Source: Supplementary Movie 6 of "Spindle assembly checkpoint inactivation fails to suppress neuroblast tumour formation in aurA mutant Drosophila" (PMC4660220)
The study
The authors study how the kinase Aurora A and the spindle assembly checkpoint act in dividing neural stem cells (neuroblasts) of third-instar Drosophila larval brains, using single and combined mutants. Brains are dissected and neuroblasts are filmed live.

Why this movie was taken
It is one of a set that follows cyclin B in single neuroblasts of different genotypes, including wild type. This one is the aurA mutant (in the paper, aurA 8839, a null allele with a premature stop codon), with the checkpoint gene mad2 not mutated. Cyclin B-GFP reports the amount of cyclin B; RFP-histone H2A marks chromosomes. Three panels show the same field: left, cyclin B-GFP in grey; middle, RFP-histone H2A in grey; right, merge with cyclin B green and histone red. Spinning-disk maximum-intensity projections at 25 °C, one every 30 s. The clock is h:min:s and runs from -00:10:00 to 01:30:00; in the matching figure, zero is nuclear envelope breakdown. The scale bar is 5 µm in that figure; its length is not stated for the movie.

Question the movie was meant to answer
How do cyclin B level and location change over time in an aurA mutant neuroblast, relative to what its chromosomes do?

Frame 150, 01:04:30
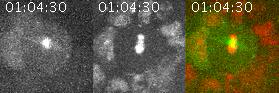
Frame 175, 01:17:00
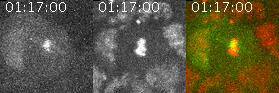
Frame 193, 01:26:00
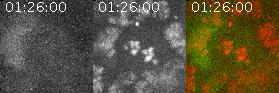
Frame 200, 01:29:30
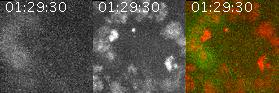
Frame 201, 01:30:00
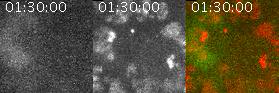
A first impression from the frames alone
Chromosome-associated cyclin B outlasts the cytoplasmic pool, then collapses within about two minutes. Seen: the cytoplasmic disc is already faint at 1:21:00 and nearly lost at 1:24:00, while a bright spot remains on the chromosomes. The spot is gone by 1:26:00, as the sets part. Established: in Drosophila embryos and some cultured cells, cyclin B loss is reported to begin at or on the spindle, so a last-surviving chromosome pool is the reverse order. The notes say the wild-type neuroblast also loses its patch last, so the order may be a neuroblast feature that the long mutant mitosis stretches enough to see. Inference: bound cyclin B is shielded from APC/C-Cdc20, or its binding sites stay filled until the free pool is nearly exhausted. The sharp collapse near sister separation suggests a local switch. Patch saturation may hide earlier loss.

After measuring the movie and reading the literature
Bright cyclin B spot does not go last
In this mutant fly stem cell a cyclin B spot on the chromosomes stays bright while the cytoplasm loses about six tenths of its signal, but the spot then vanishes as the chromosomes part, with about a quarter of the cytoplasmic signal still left to drain.

The test that would settle this, unsaturated stacks with spot and cytoplasm measured apart and FRAP of the spot, cannot be run on these display movies. What follows is order of fading in four cells, not mechanism.

Cyclin B must be destroyed for a cell to leave mitosis, and where it goes first hints at where the APC/C acts. The first reader saw a bright spot on the chromosomes of an aurA null neuroblast after the cytoplasm seemed nearly empty, and proposed a protected or filled bound pool that goes last.

Half of this is there. From 1:17 to 1:24:30 the cytoplasm falls from 0.71 to about 0.37 of its metaphase level while the spot's core looks unchanged; by half-loss, the cytoplasm is first (frame 186 against 191 for the peak). The spot then goes in about 1.5 min as the histone mass opens and splits, and the sum over all chromatin falls with it.

The spot does not go last. In the frame where it is gone, cytoplasm is still 0.27 (bootstrap 0.18-0.35), and it drains for about three minutes more. Nor is the core's constancy secure: it is clipped to white until 1:24:30, in the merge too, and total spot signal had about halved by 1:17 as it shrank.

At the end of loss, cytoplasm remains after the spot in 3 of 3 aurA cells (0.27, 0.22, 0.40). The margin at the 0.2 level is one frame in the hypomorph. The WT cell also shows it (0.37), but its movie ends before a baseline, and the result fails if that baseline is 5 grey levels higher. In aurA mad2, with little clipping, peak and cytoplasm fall together before separation, the result named as refuting. The hypomorph core is less proportional. Shielding is disfavoured, filled sites in exchange with the free pool remain possible, and destruction against release is untested.

The paper measures whole cells only. Its Fig. 4d still at 1:25:00 shows the spot without comment, and Fig. 2e shows cyclin B lost in fixed anaphases without order. The nearest paper, on neuroblasts, already states that spindle cyclin B goes first (PMC4058087); human cells add chromosomes (PMC11445581), and a cytoplasmic remainder in anaphase is known (PMC6706241).

What is left as new is a weak lead: in these aurA cells the cytoplasm starts down well before the core collapses. It rests on one cell per genotype and disappears when total spot signal is used.

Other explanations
Why does the core stay bright while the cytoplasm falls? Three exclusive answers, summing to 1. 
1. Clipping plus compaction of the plate: about 0.5. For: the core is clipped until frame 190; spot total had already about halved; the aurA mad2 peak, little clipped, tracks the cytoplasm. Against: the hypomorph core, with 0-5 clipped pixels, still held about 0.9 to cytoplasm 0.53, though with large frame-to-frame noise. 
2. Saturable sites in exchange with the free pool: about 0.35. For: constant core, then a fall once the free pool is low. Against: aurA mad2; falling spot total. 
3. Bound cyclin B shielded from APC/C-Cdc20: about 0.15. For: bright core. Against: spot gone before the cytoplasm in 3 of 3 aurA cells; in human cells chromosomes favour APC/C-cyclin B binding (PMC11445581). 
Separately, a local switch at sister separation for the final collapse, about 0.3, compatible with any of these. For: about 1.5 min in the null, 0.5-1 min in WT, as H2A opens. Against: aurA mad2 faded over about 5 min before separation. 
Bleaching or focus drift: under 0.05.

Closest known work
PMC4058087 (opened), nearest: same cell type and GFP-cyclin B; states that spindle-associated cyclin B is the first to be degraded in metaphase (citing Buffin 2007), and uses a central kinetochore/spindle region. Same: central pool before cytoplasm. Differs: not aurA; no bright core in a dim cytoplasm described in the passages I read. 
PMC11445581 (opened): human RPE-1; cyclin B1 leaves chromosomes, spindle and centrosomes first, cytoplasm later. Same end order. Differs: the cytoplasm does not lead at first. 
PMC6706241 (opened): Drosophila S2, follicle and human cells; a cytoplasmic remainder is degraded in anaphase; in S2 the centrosome pool is most resistant, so a localised pool going last has precedent, though not on chromosomes. 
PMC1171267, PMC2173076 (ids recalled): not in the open collection, so untested. 
PMC7298293: abstract only. 
Left as new: only the early cytoplasmic lead in aurA cells, unproven.

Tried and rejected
Censored Gaussian fit of the clipped spot: unreliable in long metaphase. Merge panel as an unclipped copy: also clipped. First WT cytoplasm box lay partly outside the neuroblast; it gave 0.96 left with camera background as zero, and was replaced by boxes in the H2A-dark cell. Spot splitting rather than fading: rejected. Bleaching: rejected. Spot-cytoplasm correlation before anaphase (0.76, 0.70, 0.68 in null, aurA mad2, hypomorph; -0.51 in WT): dominated by shared trends, not used. A simple 'spot first throughout' reading: rejected, since the half-loss order in the null is cytoplasm first.

